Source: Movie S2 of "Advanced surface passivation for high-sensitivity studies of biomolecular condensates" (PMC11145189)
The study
The authors coat hydrophobic glass with the surfactant Pluronic F127 (PF127) to limit sticking of biomolecular condensates, and test adding defined biotin-NeutrAvidin anchor points to this coating. Everything is reconstituted from purified proteins; there are no cells.

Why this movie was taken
It compares surfaces prepared with different amounts of anchor. Hydrophobic glass was treated with biotin-labelled BSA, then PF127, then 15 nM NeutrAvidin. The condensates are made of the engineered multivalent proteins polySUMO (1% biotin-labelled in immobilization assays) and polySIM. Red is fluorescence from the condensates; the methods give 10% Atto 647N-labelled polySIM for conventional imaging, but the caption does not name the dye. Five panels side by side, left to right: 0, 0.1, 1, 10 and 100 µg/ml, taken from the text to be the biotin-BSA concentration. The methods indicate spinning disk confocal imaging with a 100x objective. The printed clock runs from 0.00 to 30.69 s. Scale bar 10 µm.

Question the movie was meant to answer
How do the condensates behave over about half a minute on each surface, and does this differ with biotin-BSA concentration?

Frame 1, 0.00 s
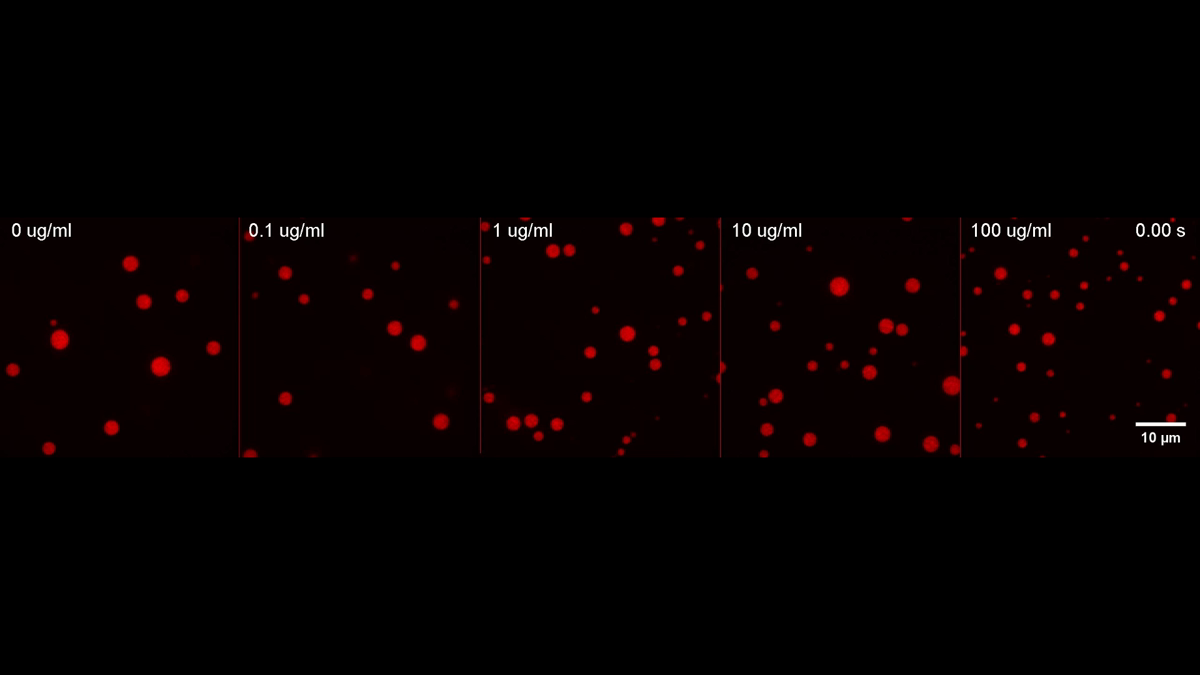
PolySUMO and polySIM are chains of repeated binding modules. Each SUMO–SIM contact is weak, but one chain can bind several partners, so together they form a network that separates from solution as protein-rich droplets. Exchange of these contacts normally keeps such condensates liquid, able to round up and fuse.

Beneath them, PF127 should adsorb to the hydrophobic glass through its central block and extend a hydrated polymer brush that resists protein sticking. Biotin-BSA, adsorbed beforehand, can hold NeutrAvidin, whose remaining sites can capture the biotin on 1% of the polySUMO. Raising biotin-BSA should therefore add tethers, and the experiment asks how many are needed to stop droplets wandering while leaving them round.

At the start, phase separation has already occurred on all five surfaces: bright droplets, mostly about 1–4 µm across, sit in a dark, protein-poor surrounding. Without biotin-BSA, the close-up shows nearly circular outlines and even fluorescence, consistent with surface tension shaping a well-mixed liquid and with little spreading on the glass. Droplets are more numerous from 1 µg/ml upward and generally smaller at 100 µg/ml, perhaps because anchors retain them before they can merge, although uneven loading could also explain this. One frame cannot distinguish tethered droplets from resting ones; their motion will.

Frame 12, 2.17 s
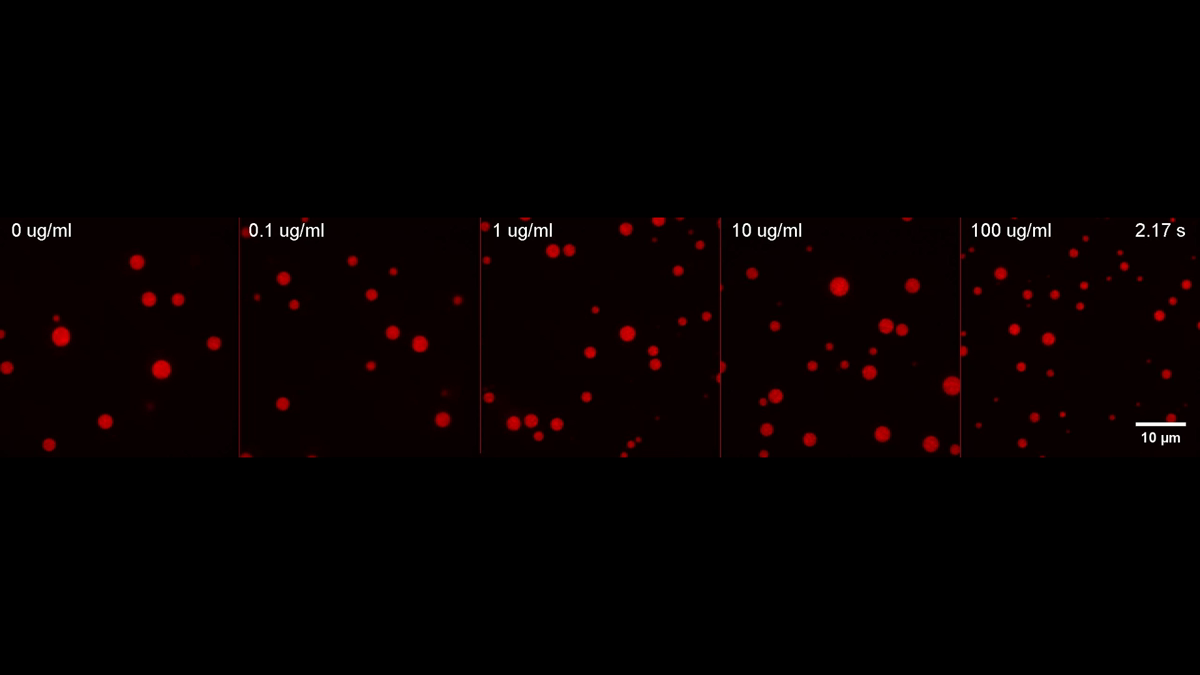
The condensates sort into mobile and held populations within two seconds. At 0 and 0.1 µg/ml biotin-BSA, droplets shift by about 1 µm on average and by up to about 2 µm, and neighbours go in different directions, which fits thermal motion rather than flow. For droplets about 3 µm wide in water, Stokes–Einstein predicts roughly 1 µm over this time, so they are not sticking to the PF127 brush.

At 10 and 100 µg/ml, droplets of similar or smaller size stay in place. Weight therefore cannot explain the arrest, whereas biotin–NeutrAvidin tethers can. At 1 µg/ml nearly all are held too. The exception is a row of three droplets near the lower edge, the largest about 1.7 µm wide, which moves about 1 µm as one unit with its spacing unchanged. They are probably linked, perhaps strung on a strand. A lone droplet under 1 µm wide about 5 µm away does not move, so small size alone does not explain escape.

Faint droplets brighten at 0.1 µg/ml, probably moving into the focal plane rather than newly condensing. Without biotin-BSA, a small droplet nears a larger one and then separates, with no fusion.

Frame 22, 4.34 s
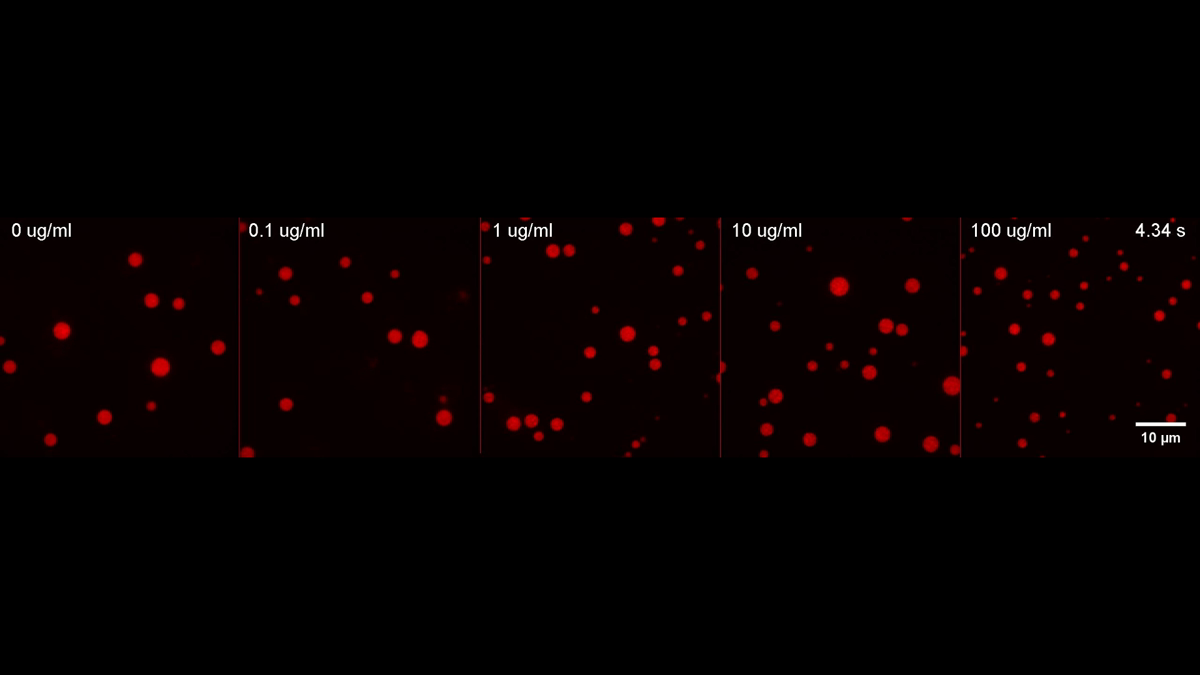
Untethered condensates are also diffusing vertically. Without biotin-BSA, the small droplet beside a large one drifts away and dims until it is gone within about 0.6 s, while another sharpens from a faint blur near the other large droplet. At 0.1 µg/ml, one droplet fades out over about 1.5 s as others stay bright. The large neighbours do not swell or deform, so small droplets leaving and entering the thin focal slice explain this better than fusion, dissolution or new condensation.

Size probably sets this. Assuming a modest density excess, thermal energy could lift a 1 µm droplet several micrometres, but a 3 µm one only a fraction of that. Larger droplets accordingly stay in focus while shifting up to about 1 µm sideways in differing directions.

From 10 µg/ml upward, even small droplets hold position and focus, strengthening the case for anchoring over settling. At 1 µg/ml, only the linked row near the lower edge moves, its two larger members staying about 2.6 µm apart. Free droplets this small would change their spacing visibly within seconds.

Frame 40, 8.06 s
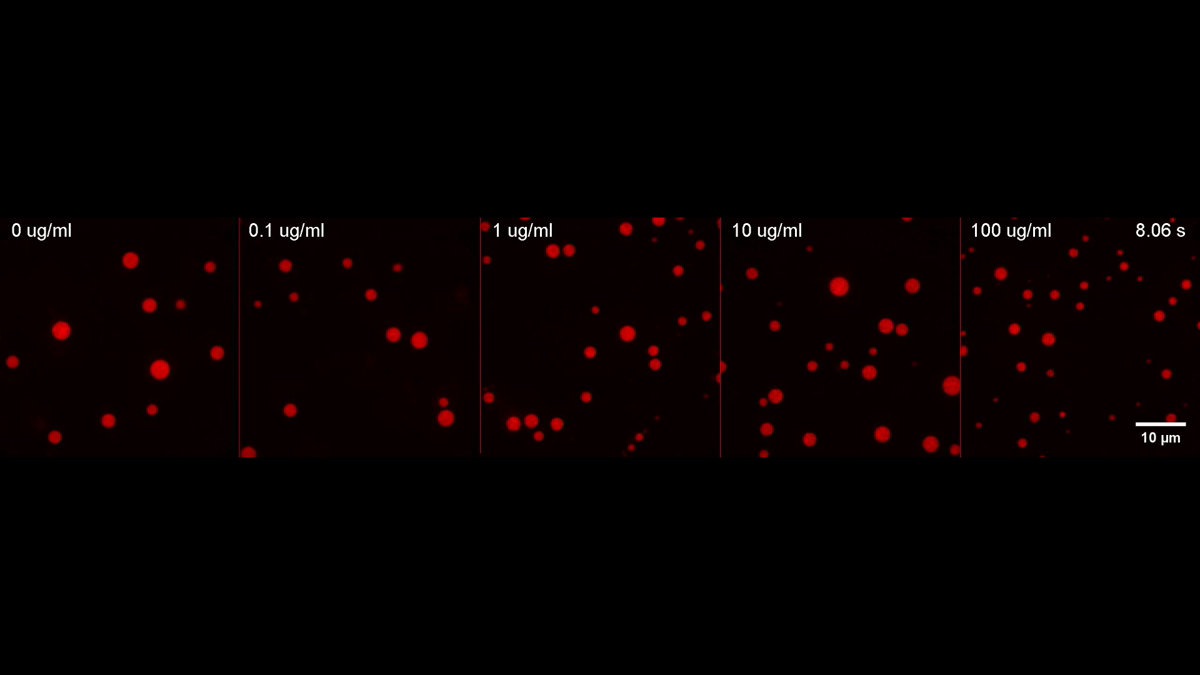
Vertical wandering without biotin-BSA now proves reversible: a small droplet near the lower edge fades by about 5.6 s, then returns by 6.8 s. Dissolution or fusion would not undo itself this way, so a droplet leaving and re-entering the focal slice is the better explanation.

The same motion probably explains the opposite changes among its neighbours. One droplet about 2.5 µm wide shrinks in outline and dims, another's outline widens slightly, and a small one sharpens from a faint blur over about 2 s. Ostwald ripening, in which large droplets grow at the expense of small ones, is unlikely: it should be far slower, and anchored droplets of similar size stay unchanged.

At 0.1 µg/ml, a small droplet reappears beside a large one and stays close for about 2 s without merging, perhaps at a different height. From 10 µg/ml upward tethering still holds. At 1 µg/ml only the row near the lower edge moves: the droplets on either side of its largest member dim together by 5.6 s and return by 7.4 s, with their spacing kept, as parts of one flexing object would.

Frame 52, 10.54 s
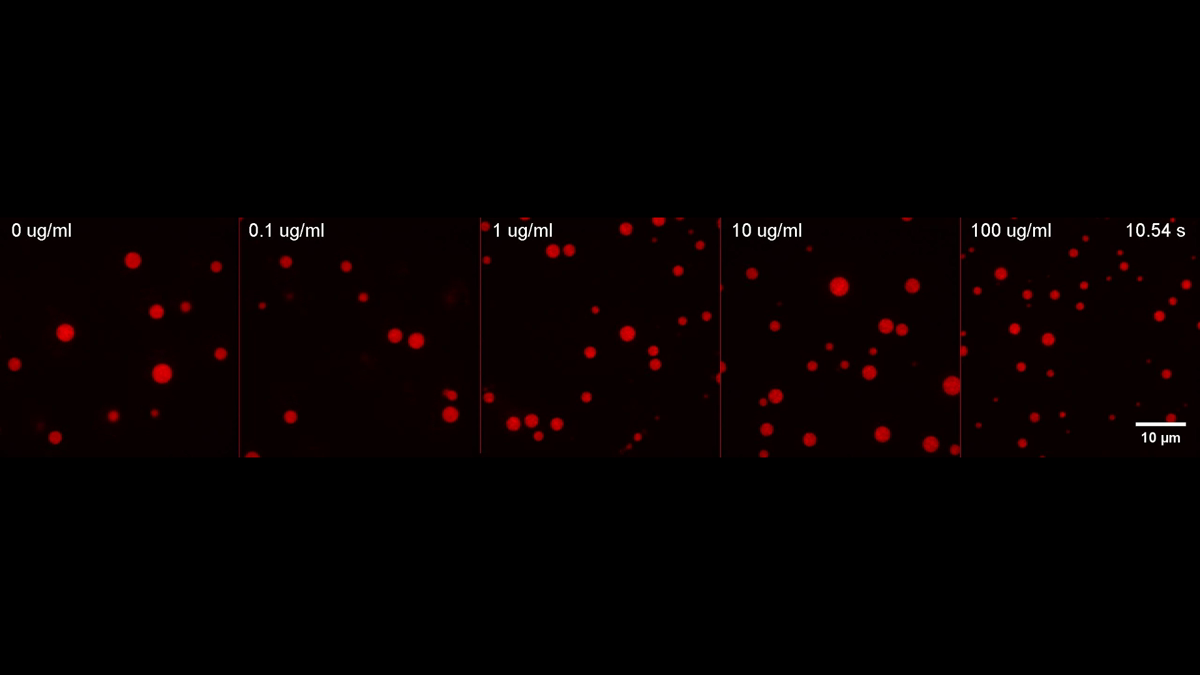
Untethered condensates keep bobbing, and those of intermediate size do so too. Without biotin-BSA, a droplet about 2.5 µm wide narrows and blurs until about 9.9 s and then partly recovers, while another narrows slightly and regains its full width by 10.5 s. The two largest barely change. Such quick reversals support changing height over ripening.

Nearly all the droplets on this surface also shift the same way, by roughly 0.7 µm on average, with individual differences on top. That suggests brief flow or stage drift added to thermal motion, although with only eleven droplets chance is not excluded.

At 0.1 µg/ml directions remain mixed and two small droplets fade. The small one beside a large neighbour still has not merged, and from about 9.3 s a second small droplet lies against it, their outlines overlapping while both stay distinct; they may be stuck together or at different heights. At 1 µg/ml, the row near the lower edge shows another faint member at its end and keeps moving as a unit, so spots that run together there need not be fusing. Droplets at 10 and 100 µg/ml stay held.

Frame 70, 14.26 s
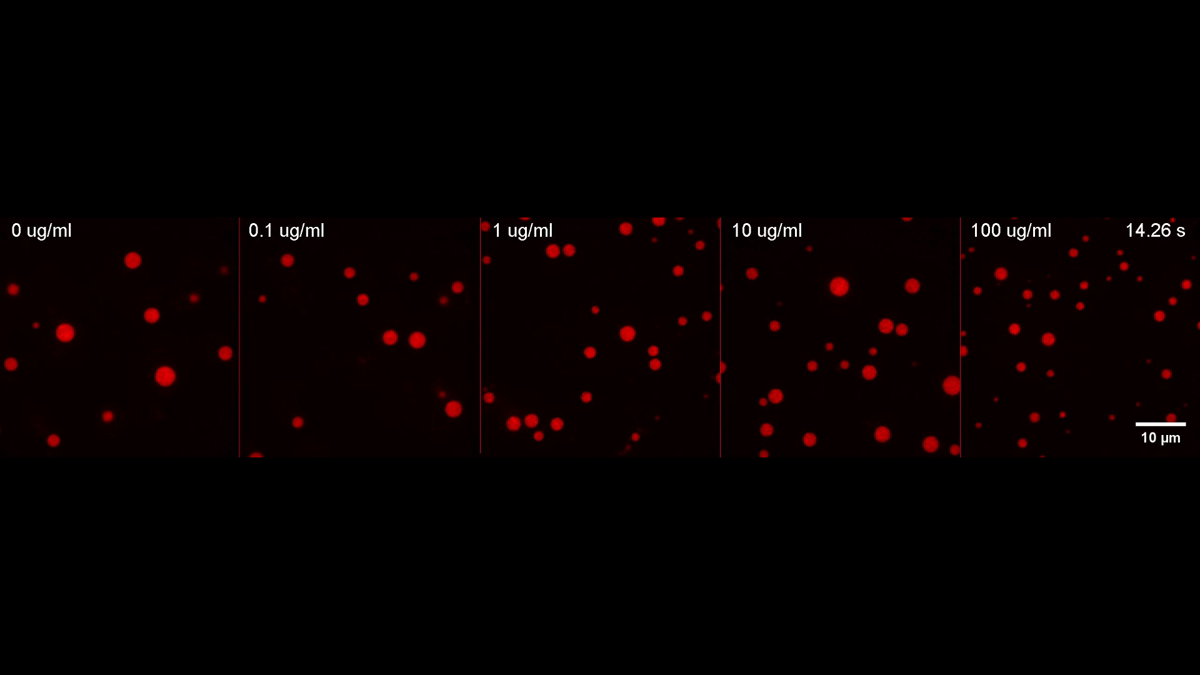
Without anchors, thermal motion lifts and lowers each condensate independently. At 0 µg/ml, a droplet nearly 3 µm wide narrows and dims until 13.0 s, then regains brightness by 13.6 s and ends wider than at 10.5 s. Meanwhile two smaller neighbours dim and brighten on different schedules. A focus shift would change them together, and condensates could not lose and regain that much protein so quickly. Such a swing exceeds what I expected at 4.34 s, so the density excess may be smaller than I assumed.

Sideways displacements on this surface are now mixed, from almost none to more than 2 µm for a small droplet, so the shared shift at 10.54 s was probably transient drift rather than steady flow.

At 0.1 µg/ml, the small droplet stays roughly 3.5–4.5 µm from its large neighbour's centre and dims without fusing, with its small companion reappearing beside it at about 13.3 s. At 1 µg/ml, the outer members of the row near the lower edge blur out by about 12 s and return in line by 14.3 s; tethered droplets at 10 and 100 µg/ml hold position.

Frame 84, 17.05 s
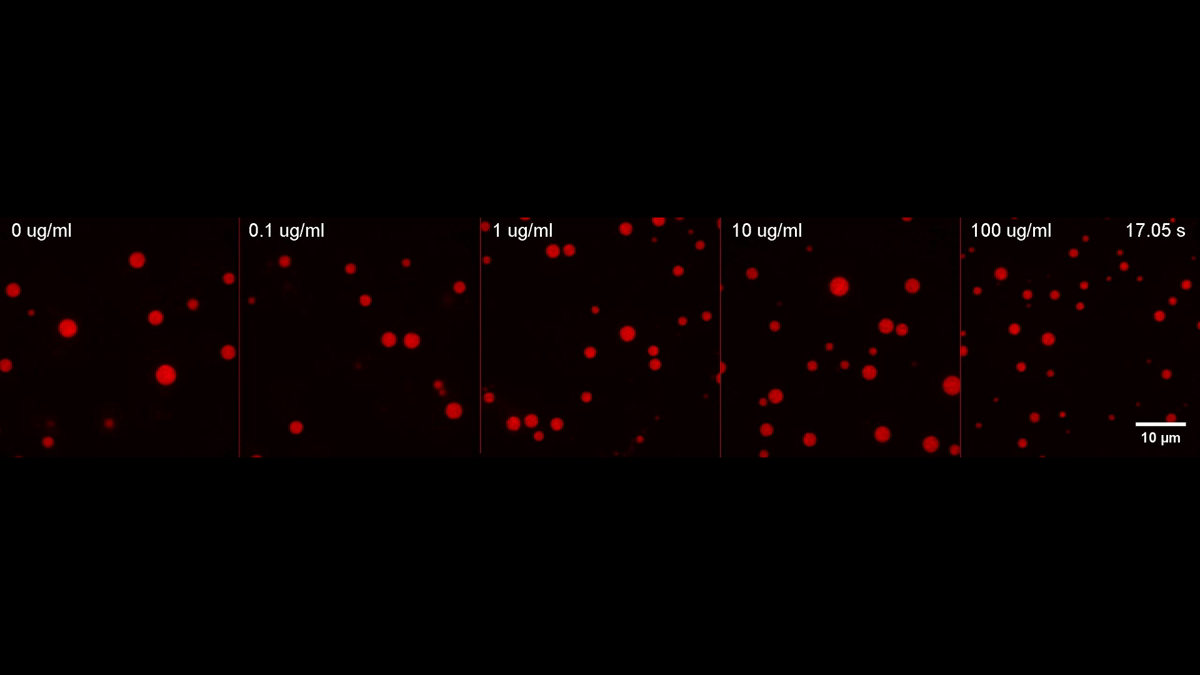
Thermal motion keeps separating the untethered condensates by size. Without biotin-BSA, a droplet about 1 µm wide wanders nearly 3 µm, while those around 3 µm wide shift about 1 µm or less, in differing directions. The same trend is seen vertically: one small droplet sharpens from a faint blur by about 16 s, its neighbour dims and brightens several times, and four larger droplets nearby keep nearly constant outlines. Diffusion slows with radius, and heavier droplets should also settle closer to the glass.

At 0.1 µg/ml, two droplets about 3 µm wide drift from roughly 5.4 to 4.5 µm between centres but remain separate. Two small ones come into focus nearly touching, without visibly merging. They appear where the earlier small pair blurred out, so they may be the same pair, still together.

At 1 µg/ml, the row near the lower edge bends and shows further faint members below, while its largest droplet stays about 2.5 µm from the next. It still behaves as one flexible chain, so spots that overlap there are not evidence of fusion. All other droplets there, and those at 10 and 100 µg/ml, stay put, as tethering predicts.

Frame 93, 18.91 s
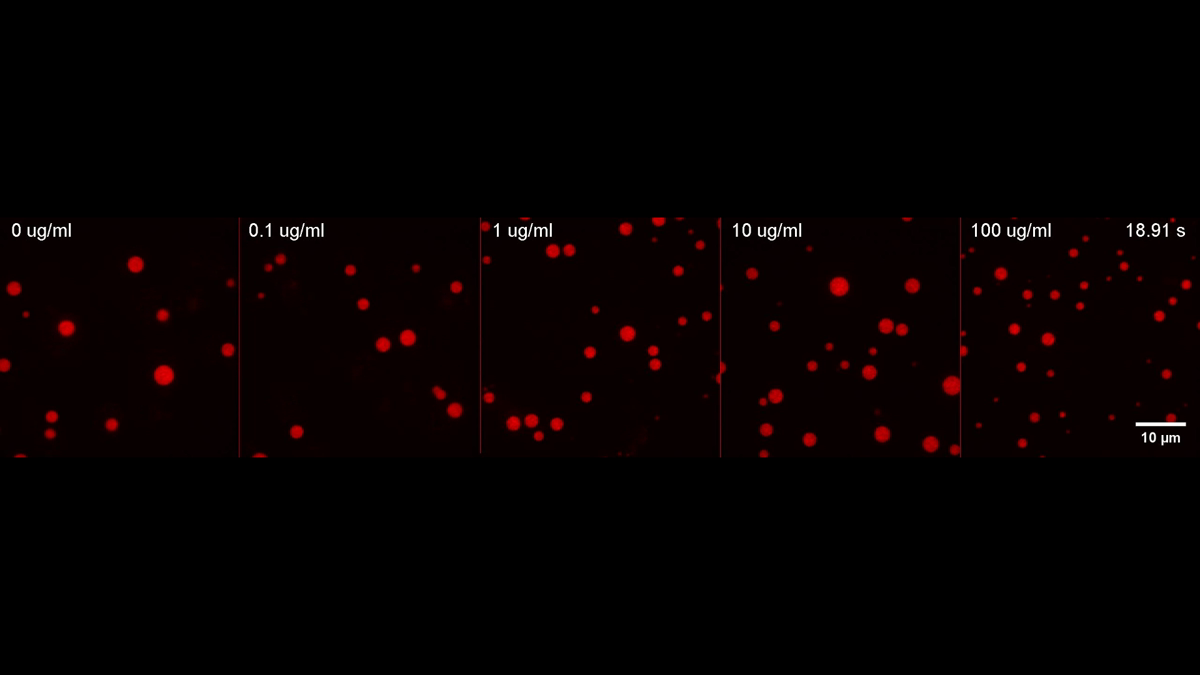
Without anchors, the condensates keep rising and falling independently. At 0 µg/ml, a droplet about 3 µm wide narrows to roughly 2 µm by about 18.0–18.3 s, then partly recovers. Over the same period, two droplets near the lower edge sharpen and widen and a third shrinks, so a focus shift cannot explain the changes. If the optical slice cut the narrowing droplet through its middle at first, it moved about 1 µm vertically, a rough estimate that is rather large for thermal motion alone in under a second. Even a droplet about 3.6 µm wide narrows slightly, while the largest, near 4 µm, barely changes.

At 0.1 µg/ml, the two 3 µm droplets that had approached move apart again, from about 4.6 to 5.1 µm, showing no sign of attraction. The small, nearly touching pair stays close and turns without visibly merging; contact remains unproven.

At 1 µg/ml, the whole row near the lower edge fades together to a faint curved blur by 18.9 s, as one linked object lifting out of focus would. At 10 µg/ml, a faint blur appears among the held droplets by the end, probably a free droplet nearing the focal slice. The anchored droplets at 1 µg/ml and above remain in place.

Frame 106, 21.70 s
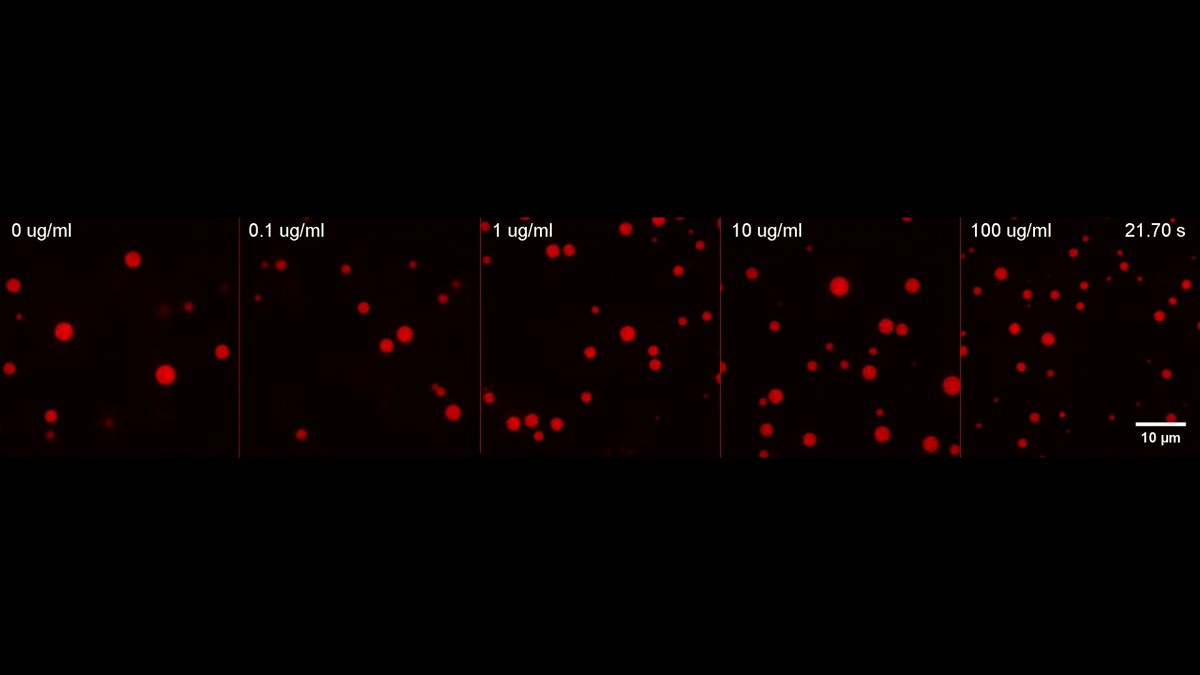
Brownian motion continues to move the untethered condensates in and out of the optical slice. Without biotin-BSA, three droplets of about 1.5–2.5 µm dim at about the same time near 19.5–19.8 s and partly recover by 20.8 s. Two others about 2.5–3 µm wide do not change, so this is more likely coincidence than a focus shift. Two of the three then nearly vanish by 21.7 s while the third brightens. A droplet narrowed to about 3.2 µm returns to roughly 3.6 µm, mostly between 20.2 and 20.8 s. Recovery of its earlier width, with no visible merger, favours reversible height change over growth. The largest droplet keeps its size.

At 0.1 µg/ml, the two 3 µm droplets approach again, to about 4.3 µm between centres, and still stay separate. Their back-and-forth motion fits random encounters without lasting attraction.

At 10 µg/ml, a droplet about 1.5 µm wide comes into focus by 19.2 s and jitters among motionless neighbours. It shows that unbound droplets still exist above a strongly anchoring surface and that the stillness around it is not a property of the fluid. At 1 µg/ml the linked row stays out of focus. The main droplets at 1 µg/ml and above hold position and size, so tethering suppresses both sideways and vertical wandering.

